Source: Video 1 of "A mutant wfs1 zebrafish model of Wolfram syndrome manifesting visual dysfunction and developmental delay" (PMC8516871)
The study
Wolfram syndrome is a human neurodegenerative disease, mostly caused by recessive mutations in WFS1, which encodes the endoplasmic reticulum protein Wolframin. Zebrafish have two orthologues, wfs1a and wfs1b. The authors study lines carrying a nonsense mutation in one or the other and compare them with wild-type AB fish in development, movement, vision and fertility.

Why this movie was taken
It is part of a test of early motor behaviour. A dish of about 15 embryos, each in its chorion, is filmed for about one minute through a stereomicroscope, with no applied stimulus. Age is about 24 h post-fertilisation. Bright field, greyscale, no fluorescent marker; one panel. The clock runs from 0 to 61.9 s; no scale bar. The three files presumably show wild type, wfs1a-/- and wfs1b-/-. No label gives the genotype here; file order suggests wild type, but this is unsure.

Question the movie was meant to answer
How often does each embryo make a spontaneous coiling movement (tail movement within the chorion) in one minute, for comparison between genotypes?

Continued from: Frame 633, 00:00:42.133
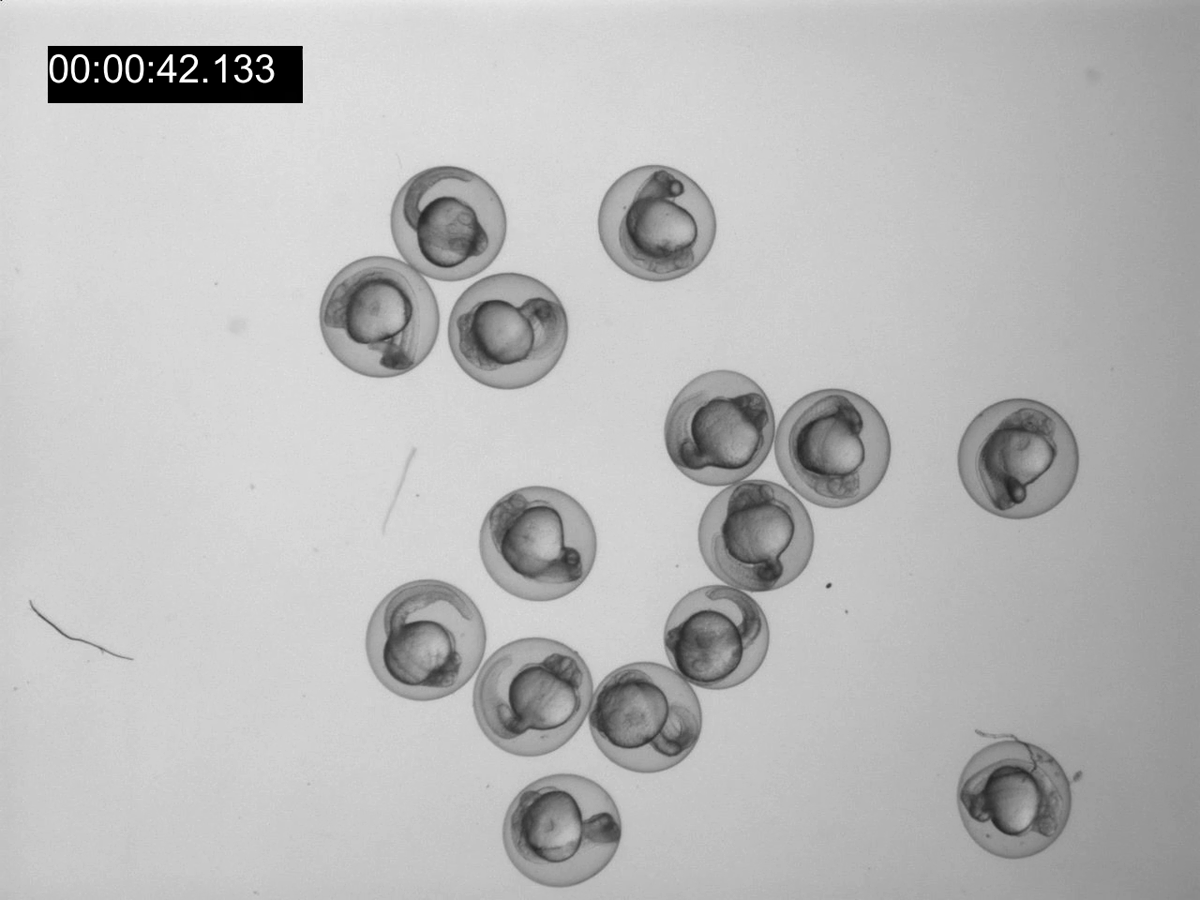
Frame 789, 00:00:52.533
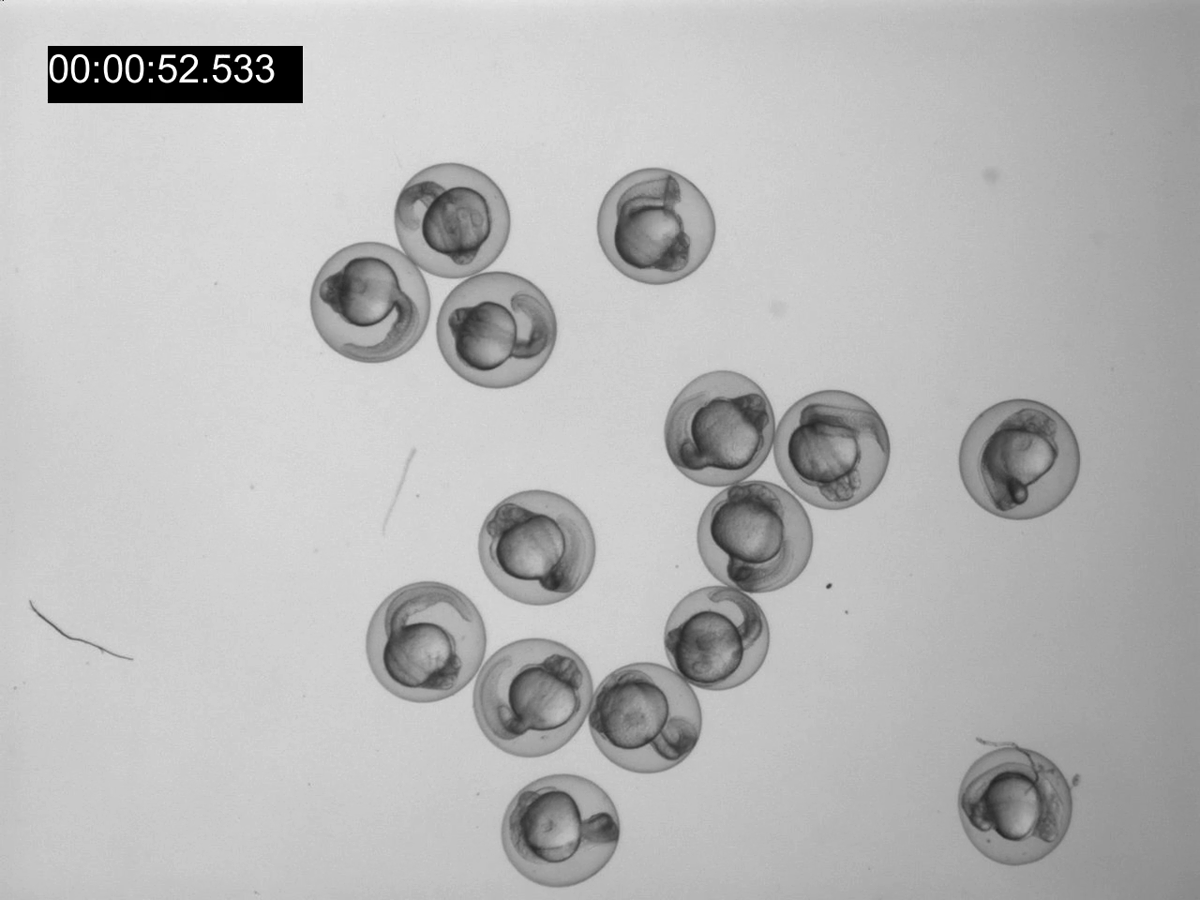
Spontaneous coiling involves seven embryos in this interval: all four of the original group, two central-cluster embryos and the embryo alone inside the arc. That embryo starts at 44.8 s and swings its tail back along the chorion into its opening posture. Within the group, one swings its folded tail out at 46.7 s, and its neighbour folds its tail at 48.7 s. The two touching central-cluster embryos coil at that same moment, 48.7 s, although their chorions do not touch the group, so this coincidence needs no contact.

Two embryos are caught moving. One began at 51.6 s, when it swung out its folded tail, and is now curling the tail into a hook. The other began at 51.9 s and rolls within its chorion, swinging its head partway around while its tail straightens over the yolk. This slower phase could be continuing contraction or relaxation after the first twitch.

Zebrafish of this age respond to touch within a fraction of a second, so jostling could in principle trigger coils. Among the three mutually close group members, however, starts here lie 2 to 3 s apart, and the rolling embryo touches no neighbour, which favours internally driven bouts.

The lower cluster stays at rest after its bouts at 33 to 40 s, as does the one central-cluster embryo that has not yet coiled.

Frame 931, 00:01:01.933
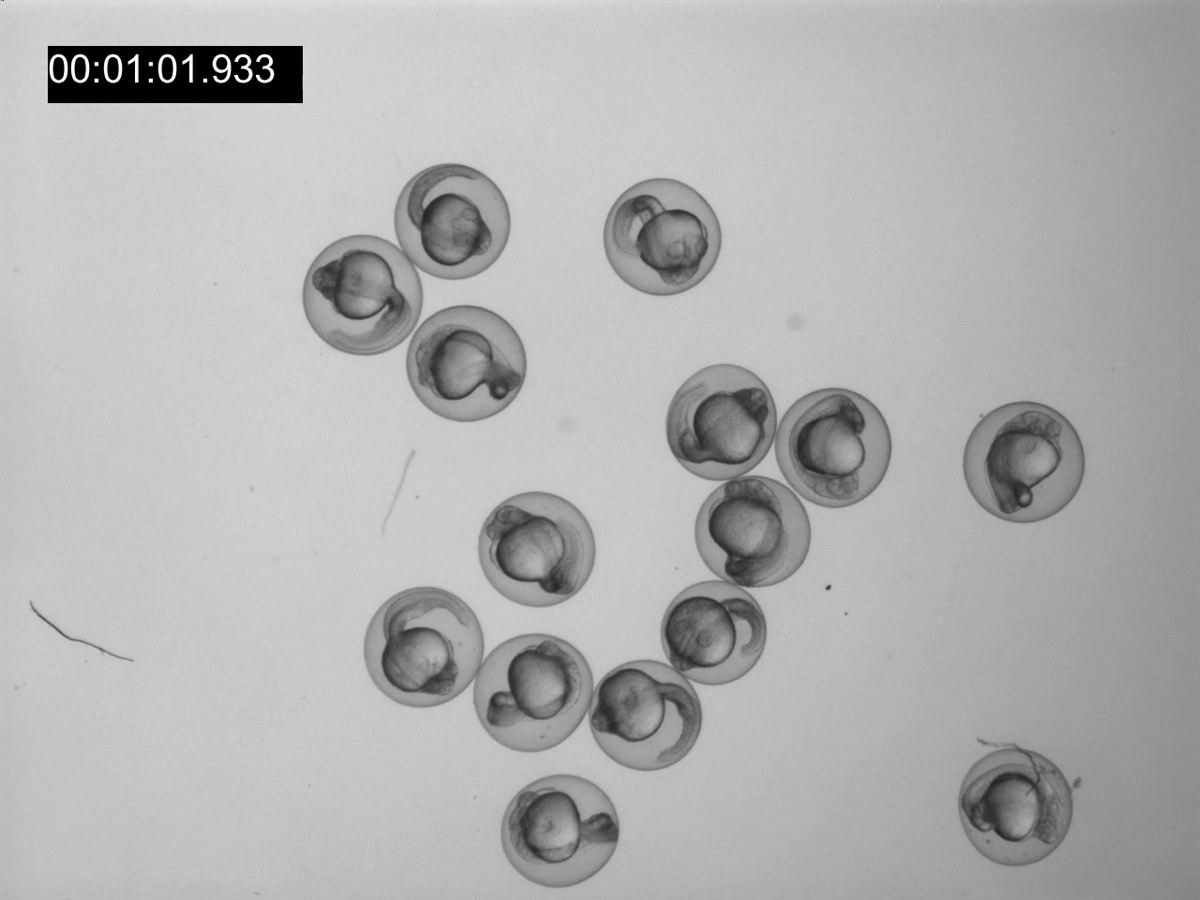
Spontaneous coiling reaches the last inactive embryo: at 55.9 s one central-cluster embryo turns over within its chorion and settles back almost exactly as it was. All fifteen have therefore coiled at least once, so every one has a working path from spinal cord to trunk muscle.

Five other embryos start bouts. Two touching lower-cluster embryos coil at 53.2 and 53.6 s, one re-bending its tail and the other extending it. A central-cluster embryo folds its tail at 54.9 s, and one of the original group swings its tail out along the chorion at 56.0 s. A lower-cluster embryo that had so far made only weak bends folds its tail strongly at 60.4 s. The embryo rolling at 52 s completes its turn by about 53.6 s. Tails move both ways, so folding is a reversible resting posture, not a fixed deformity.

Another member of the original group comes to look folded without a new bout. Its chorion glides away between 53 and 60 s, and the whole embryo rolls slowly until its tail is seen end-on.

The dish is jolted at about 60.8 s and every embryo shifts together. No coil starts in the remaining second, weak evidence that such a jolt does not evoke one. Neither isolated embryo coils in this interval. All are still for the last third of a second, and any effect of wfs1 loss cannot be read from this unlabelled dish.

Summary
In zebrafish of about 24 h, other work shows that electrically coupled spinal interneurons fire in periodic bursts (PMC3525839). They drive motor neurons on one side, so the trunk muscle there contracts and the tail coils without a stimulus. Here all fifteen embryos rest for the first 0.4 s, and the first coil starts at 1.3 s. Five have coiled by 10.7 s, twelve by 21 s and fourteen by 42 s; the last, in the central cluster, coils at 55.9 s and returns to its old posture. The main swing usually takes about a second, and the median rest between successive starts in one embryo is about 13 s.

Bouts are spread over the minute and bunch across the dish no more than independent circuits would. Tails alternate between folded and extended resting postures, so folding is not a fixed deformity. Some slow turning is passive: drifting chorions carry whole embryos round without a coil.

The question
The movie answers this for its own dish. I count 45 bouts in 62 s, about 2.9 per embryo per minute, and every embryo moves. One embryo of the central cluster and one of the lower cluster make a single bout. Four embryos make five, three of them touching members of the outlying group. The count joins most double bends into one bout and includes two slow, weak bends of one lower-cluster embryo, so it could change by a few. The embryo crossed by the kymograph coils at 1.3, 8.7, 29.5, 39.9 and 46.7 s; its shift near 51 to 52 s is chorion displacement, not a coil.

Other work reports about 0.087 coils per second at 24 h, roughly five per minute (PMC3917250), so this dish is somewhat less active, as a small age or temperature difference could explain. The two companion dishes, counted the same way, give about 29 and 55 bouts, or 1.9 and 3.8 per embryo per minute. No file names its genotype and each shows one dish, so these differences cannot be assigned to wfs1.

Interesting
First, several embryos switch between the same two resting postures. One of the outlying group and one central embryo each coil five times and change posture every time, and each posture is regained almost exactly. Successive coils may bend alternate sides, or the chorion may simply offer two stable fits. I am sure of the switching but not of its cause. Filming dechorionated siblings from above would test it.

Second, activity is uneven, from one to five bouts per embryo. Small differences in stage or circuit excitability could explain this, but so could chance in one minute. Staging by somites and filming for ten minutes would show whether the differences persist.

Third, touching neighbours coil within a second of each other seven times, against about three expected if timing were independent. This is borderline and was noticed after the fact. Three touching embryos fire in sequence at 28.9, 29.5 and 29.9 s, yet near-simultaneous bouts also occur in embryos that do not touch. Singly housed embryos would show whether contact evokes some coils, which would inflate a count of spontaneous ones.

